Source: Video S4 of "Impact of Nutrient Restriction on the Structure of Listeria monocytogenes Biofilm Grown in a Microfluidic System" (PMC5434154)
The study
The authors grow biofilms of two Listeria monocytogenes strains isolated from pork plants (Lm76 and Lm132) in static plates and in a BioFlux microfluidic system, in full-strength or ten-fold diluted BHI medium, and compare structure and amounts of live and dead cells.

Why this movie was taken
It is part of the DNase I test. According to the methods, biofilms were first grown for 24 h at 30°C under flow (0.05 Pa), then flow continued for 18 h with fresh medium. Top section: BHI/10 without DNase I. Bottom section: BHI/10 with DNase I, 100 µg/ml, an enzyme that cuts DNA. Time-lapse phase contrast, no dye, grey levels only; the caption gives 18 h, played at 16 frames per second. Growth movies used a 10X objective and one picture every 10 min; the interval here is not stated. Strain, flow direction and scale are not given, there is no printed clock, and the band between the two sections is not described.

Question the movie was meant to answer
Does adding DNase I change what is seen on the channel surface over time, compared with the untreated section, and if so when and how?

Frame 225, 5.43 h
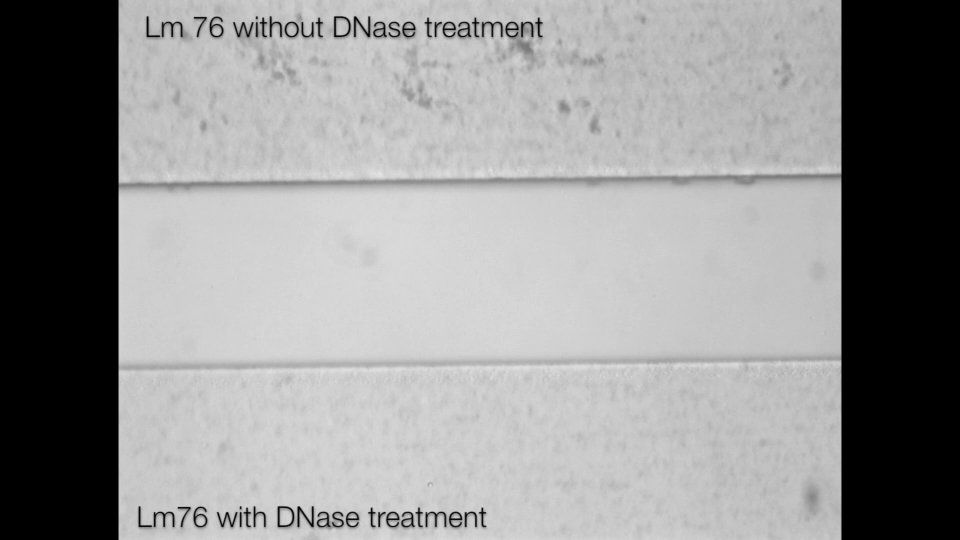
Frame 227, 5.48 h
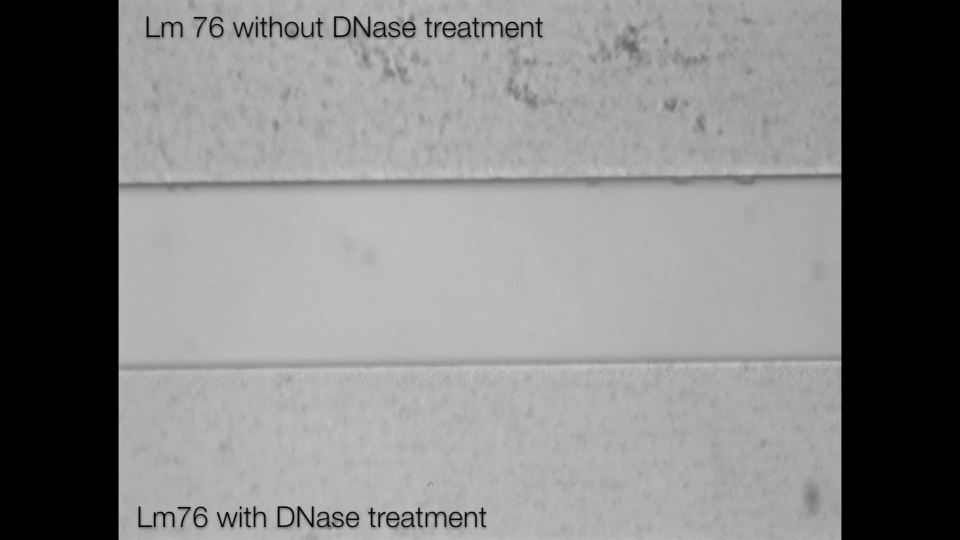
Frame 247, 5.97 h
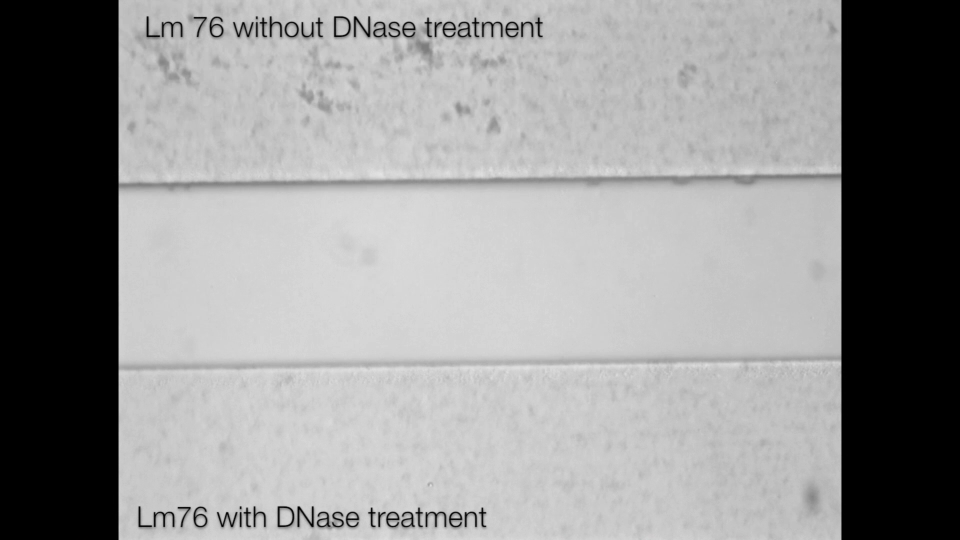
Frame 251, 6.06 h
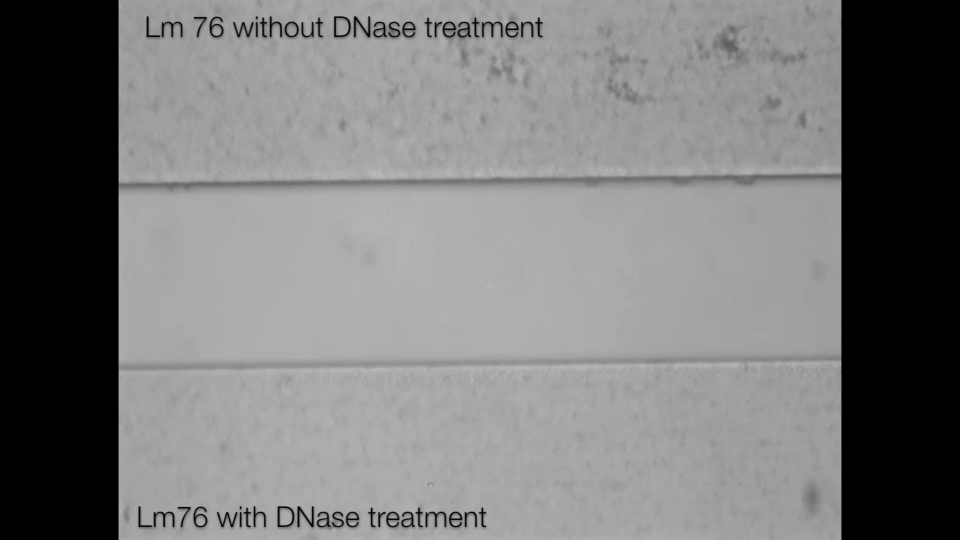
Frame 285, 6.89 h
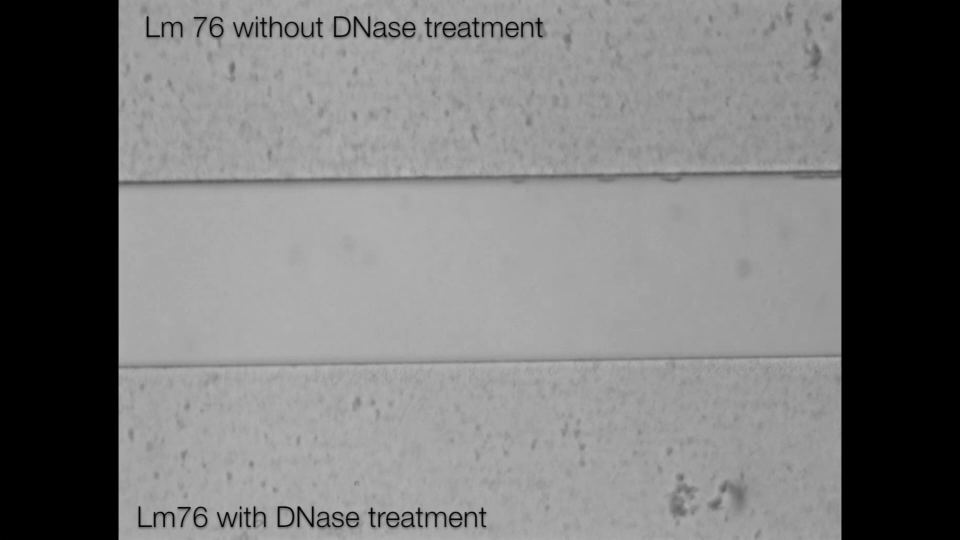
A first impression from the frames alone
Aggregates may be creeping over the surface as linked rafts rather than floating freely. Seen: large pieces advance only about a seventh of the field between frames 225 and 227. They keep their outlines and nearly the same spacing while the layer beneath stays put; one small clump lags and the rearmost piece slowly closes up. Established knowledge: at 0.05 Pa wall shear in a shallow water-filled channel, free particles should cross a 10X field in seconds, and differences in height should scatter them. If pictures are minutes apart, as the 18 h caption implies, these pieces move far slower than the fluid. Inference: they may roll or slide with transient bonds, or be joined by transparent matrix that phase contrast does not show. That would be surface migration of intact biofilm rather than shedding into the stream.

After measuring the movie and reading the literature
Slow creep of biofilm rafts comes from editing
In one passage, shown twice at two different playback speeds, clumps of bacteria cross the untreated channel in near-fixed formation; they are most likely debris carried by the flow, because the running time of this edited film cannot show that they move slowly.

What cannot be tested comes first: the movie has no clock, original frame rate, beads or matrix stain. Absolute speed, speed relative to the fluid and hidden links are therefore open.

What is seen is one passage of loose biofilm pieces through the untreated channel, shown twice. From frame 223 to 229 the main clump moves 102, 105 and 99 px per kept frame, about one seventh of the field, over a layer that shifts by 0.15 px or less. Of 19 objects tracked at 223-227, 16 move together within 95-110 px per step and three are slower; at 225-229 it is 15 of 18, again with three slower. So the formation and the lagging pieces are real.

The inference of slow creep fails because it uses running time as physical time. Frames 245, 247 and 251 repeat 219, 223 and 229. The stretch 223-229 lasts six file frames, then four; the same pieces step about 102 px, then 153 px. The first reader measured the slowest part.

Specks in the DNase channel, behind a wall, also take smaller steps after frame 223: pooled 120, then 51 px, and 73 px in the replay. No bond could pass between the channels. This evidence is limited: the signal is weak, single bottom specks could hardly be followed, bottom steps were already falling, and the ratio between channels changes later. Both showings slow at the same source picture near a brightness change, so some slowing lies in the footage itself, through camera or flow. A shared flow change would still mean that the pieces follow the stream.

Flow of 0.05 Pa and 50 µl/h in a 350 by 70-75 µm channel gives about 0.6-0.7 mm/s; at an assumed scale one step takes 0.2-0.3 s. That fits live filming and the paper's words that biofilm detached within seconds of DNase, but it is consistency and not measurement.

The same detector finds moving patterns in 23 of 363 pairs in each S4 channel and almost none in S1 and S2. A large clump also crosses the DNase channel. In S3 small pieces peel from an attached clump and advance slowly per frame. This keeps near-surface rolling at video rate as a minor possibility.

Clumps carried or rolling downstream are known in S. aureus in BioFlux (PMC6637047), and Listeria washout after DNase when flow resumes is known (PMC4686886). What remains is a caution: speeds and event times in this passage of Video S4 cannot be read from its 18 h caption.

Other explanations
1. Slow creep at minutes per picture (the claim): about 3%. For: the 18 h caption. Against: two playback speeds of the same pictures; smooth, shared steps in one passage; 10 min is stated only for growth movies.
2. Rolling or sliding near the surface, at video rate: about 7%. For: pieces are in focus with the layer; speed relative to fluid unmeasured; in S3, small pieces peel off an attached clump and advance slowly per frame. Against: no pauses in main-clump steps (102, 105, 99); the clumps are faster than all 3 slow specks in each window. Rotation was not measured.
3. Invisible matrix links, floating or not: about 15%, compatible with the best explanation. For: spacing kept within about 5%. Against: the group 265 px ahead has the same speed, so a shared stream is enough; slower specks show not everything is linked. Untested without a stain.
4. Real flow slowdown shared by both channels: possible and not excluded; it also means the pieces follow the flow.
5. Drift or noise: rejected, layer shift 0.15 px or less.

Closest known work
Nearest opened: PMC6637047 (passages): S. aureus in BioFlux, clumps break loose and are carried downstream, and at 0.45 dyn/cm2 smaller structures shed cells and roll downstream. Same device and similar shear; differs in species and in regular timing.
PMC4686886 (passages opened): L. monocytogenes in 0.1 BHI, DNase-treated biofilm almost completely removed when flow was turned on again. Same washout; differs in strain, chamber and in using snapshots; no moving untreated rafts in the passages read.
PMC5434154 (source, passages opened): detachment reported, rafts not described.
PMC1082509 (Rupp 2005, rolling migration): could not be opened, known only from its title.
PMC5173178 and PMC4909806 (passages opened): channel size only.
Left as new: only that this movie replays a clip at different speeds, which is a fact about the film and not about biology.

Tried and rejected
Counting distinct pictures as a clock: works by eye for S1, but S4 noise hides it. Single-frame layer correlation (0.4-0.9) was not informative, as debris crosses the field; median layers gave 0.80-0.91. Backward tracking 223 to 221 failed for three rear pieces (scores below 0.4); the lagging speck gave an impossible forward jump (score 0.80), dropped. In the replay, second-step rear-clump (180 px) and first-step lead-group (89 px) matches disagree with the rest and have scores near 0.5; treated as unreliable, not as proof of rigid motion. Frame 249 has no kept match in the first showing. Individual tracking in the bottom channel failed.

